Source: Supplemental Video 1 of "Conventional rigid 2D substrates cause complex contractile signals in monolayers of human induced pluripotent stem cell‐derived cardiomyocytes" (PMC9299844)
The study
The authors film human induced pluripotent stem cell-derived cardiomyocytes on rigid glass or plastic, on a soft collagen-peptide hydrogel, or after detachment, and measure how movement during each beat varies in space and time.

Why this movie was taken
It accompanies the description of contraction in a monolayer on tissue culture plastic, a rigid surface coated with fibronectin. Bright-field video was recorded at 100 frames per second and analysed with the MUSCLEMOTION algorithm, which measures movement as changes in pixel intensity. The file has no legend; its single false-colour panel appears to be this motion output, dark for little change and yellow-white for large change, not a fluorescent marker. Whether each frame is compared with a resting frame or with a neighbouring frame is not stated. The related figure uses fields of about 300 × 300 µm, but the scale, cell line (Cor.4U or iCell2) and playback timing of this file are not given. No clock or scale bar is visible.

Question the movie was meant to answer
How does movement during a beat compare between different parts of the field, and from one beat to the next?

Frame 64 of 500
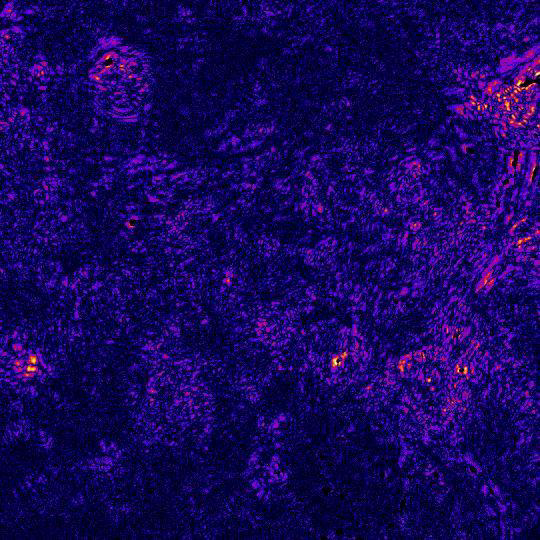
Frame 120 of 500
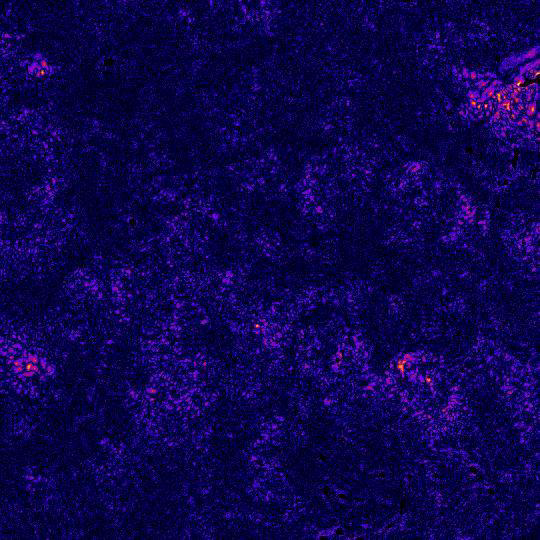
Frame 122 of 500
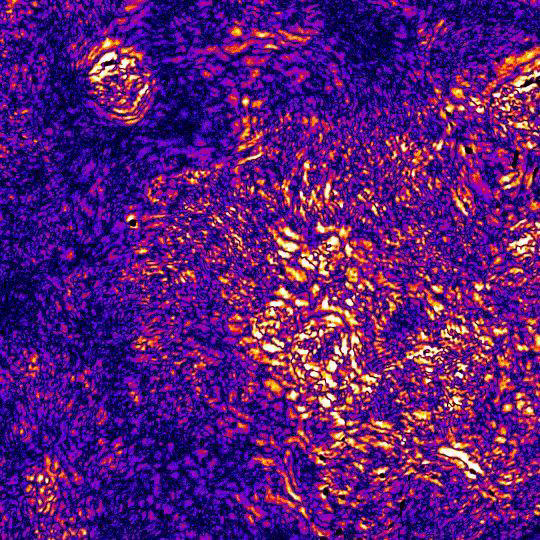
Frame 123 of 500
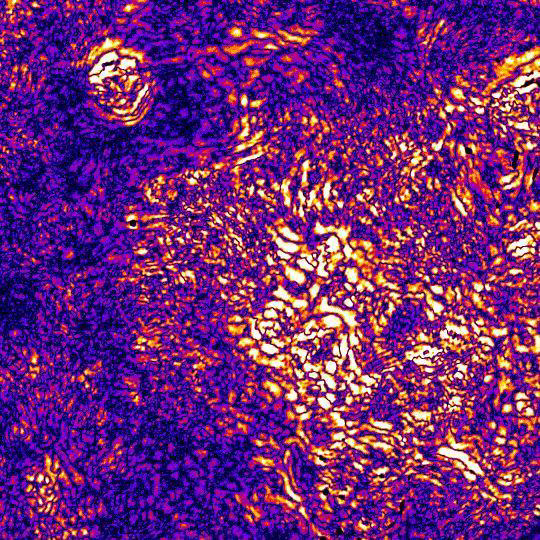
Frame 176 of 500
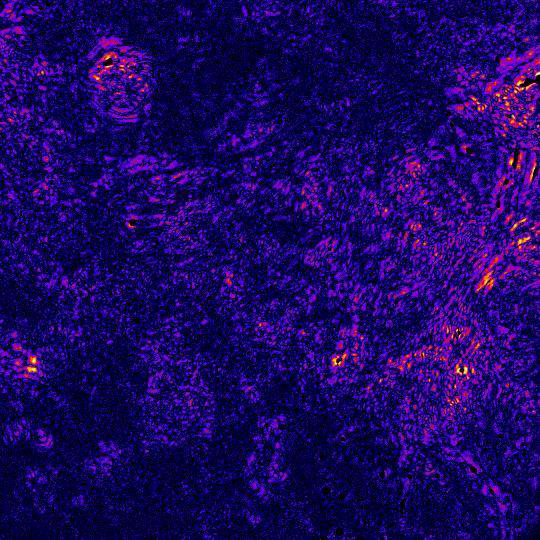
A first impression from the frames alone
Cells return by a different path: streaks turn by almost a right angle between early contraction and relaxation. Seen: in the close-up at 122-129 many streaks run roughly horizontally or down to the right. At 157-176 they run up to the right at the same sites, and the active area has moved to the right. The same change occurs from 5 to 43, 241 to 286 and 359 to 400. Inference: each point traces an open loop instead of retracing a line, so relaxation is not contraction in reverse. Loops need force timing to differ between neighbours, or viscous and elastic coupling to differ by direction. A scalar motion amplitude hides this.

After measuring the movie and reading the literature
Heart-cell sheets relax along a different path
In one filmed field of beating human heart cells on hard plastic, many spots, mostly on the right-hand side, appear to move out along one axis and come home along another, in the same way on every beat.

The decisive test, tracking raw texture in x and y, cannot be run: only unsigned difference images were released, and my attempt to rebuild trajectories failed its controls. What follows concerns displacement axes in one field over four beats.

If a heart cell shortened and relaxed along one line, each point would retrace its path. Each frame here shows how far the picture differs from rest, and simulation confirms that streaks in such pictures lie at right angles to displacement. Streaks therefore report the axis of movement, without its sign.

Of 82 blocks with a clear axis, 37 turn by more than 45° in every beat; on the right side 25 of 35 do. Fourteen of 82 turn by less than 20° every time, and 31 are mixed. In the lower right the pooled axis goes from about −20° to 80°, and right-central from about −32° to 60°, while repeats at the same phase differ by 3-4°. The observation is confirmed, although the accompanying rightward shift of activity is small.

Pattern matching agrees that relaxation is not contraction in reverse (r 0.35, against 0.97 between beats). It is weaker evidence than it looks: blur gives similar values, and 28 of 48 left-hand blocks also mismatch. Blur does not explain the turning: passed through the same gate it exceeded 45° in at most 4 of 19 simulated trials.

Is the path an open loop? Probably. In turning blocks the signal falls only to about half of peak during the plateau, whereas a simulated path back through rest falls to 0-7%. Against this, observed values lie below the simulated loop, a few small tiles come near rest, and only 11 of 37 blocks stay oriented enough to follow turning continuously; both senses of rotation occur.

Turning goes with multi-peaked traces: 36 of 63 such blocks, against 4 of 19 single-peaked ones (spatial-shift p = 0.02). A two-dimensional tug-of-war between cells pulling along different axes would fit, but that cause, and the first reader's force-timing and viscosity proposals, are untested.

The paper reports multi-peaked amplitudes on rigid surfaces (Figs 5-7) and models a one-dimensional row (Fig 13); I found no direction or trajectory. Hysteresis-like trajectories are reported on beating hearts (PMC5387404), and contraction and relaxation directions in similar sheets (PMC7511828). What remains new is the monolayer case and its link to multiple peaks. The second movie is the same recording, so independent replication is absent.

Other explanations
1. Straight retrace, streak change due to visible texture (about 0.04). Same texture gives r 0.97 beat to beat and 0.35 between phases; simulated retrace gives r 0.80-0.98 and almost no turn.
2. Overshoot past rest on the same line (about 0.04). Would keep the axis and r 0.80-0.88.
3. Two straight trips in different directions joined at rest: non-retracing, no area (about 0.15). Simulated floor 0-7% against 47% observed, but observed floors are below the simulated loop and a minority of small tiles approach rest.
4. Focus change or cell thickening (main cause of the turn about 0.08; contributor likely). For: blur gives r near 0.3, like the data, and can turn the axis in weakly anisotropic texture, so the pattern test alone cannot exclude it. Against: the gated control turns far less often than the data.
5. Drift, reference or compression artefact (about 0.02). Late diastole is nearly unoriented, 14 of 82 blocks do not turn, and the effect repeats with each beat.
6. Mechanisms not separable here: unequal force timing, direction-dependent viscoelastic recoil, differential adhesion (suggested in the paper), conduction delay (the paper reports near-uniform action potentials).

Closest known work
NEAREST: PMC5387404 (opened in passages). Video markers on beating hearts in situ show a well-conserved contraction-relaxation trajectory, "a kind of hysteresis loop due to the intrinsic viscoelastic properties of the myocardium". Same: repeatable non-retracing path each beat. Differs: whole heart surface, signed tracking. Left as new: the same kind of behaviour indicated in a stem cell-derived monolayer on plastic, and its association with multi-peaked traces.
- PMC7511828 (opened): direction histograms for contraction and relaxation in hiPSC-cardiomyocyte sheets, depending on pacing site; passive stretch suggested. Differs: velocity histograms, no point trajectories in the passages read.
- PMC5591919 (opened): x-y markers in mouse cardiac syncytia; scalar kinematics in the passages read.
- PMC6895104 (opened): displacement and strain maps with rotating shear regions; no out-versus-back comparison found.
- PMC3984432 (opened): radial and tangential signals in single iPSC cardiomyocytes, no main axis; no loop found.
- PMC10799933 (opened): names trajectory software; no loop found.

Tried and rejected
- Trajectory reconstruction by rank-1/rank-2 factorisation: failed its controls (straight line with sign change read as 38°, 90° loop as 46°); discarded.
- Using pattern mismatch alone as proof of a loop: rejected, because blur alone gives similar r and left-hand blocks mismatch too.
- Single sense of rotation: rejected, both senses occur.
- Naive p = 0.0004 for multi-peak association: replaced by spatial-shift p = 0.02.
- Large rightward shift of activity: only a small centroid change.
- Video 2 as replication: same recording.
- Loop area in micrometres and travel direction: not obtainable from unsigned, clipped images.

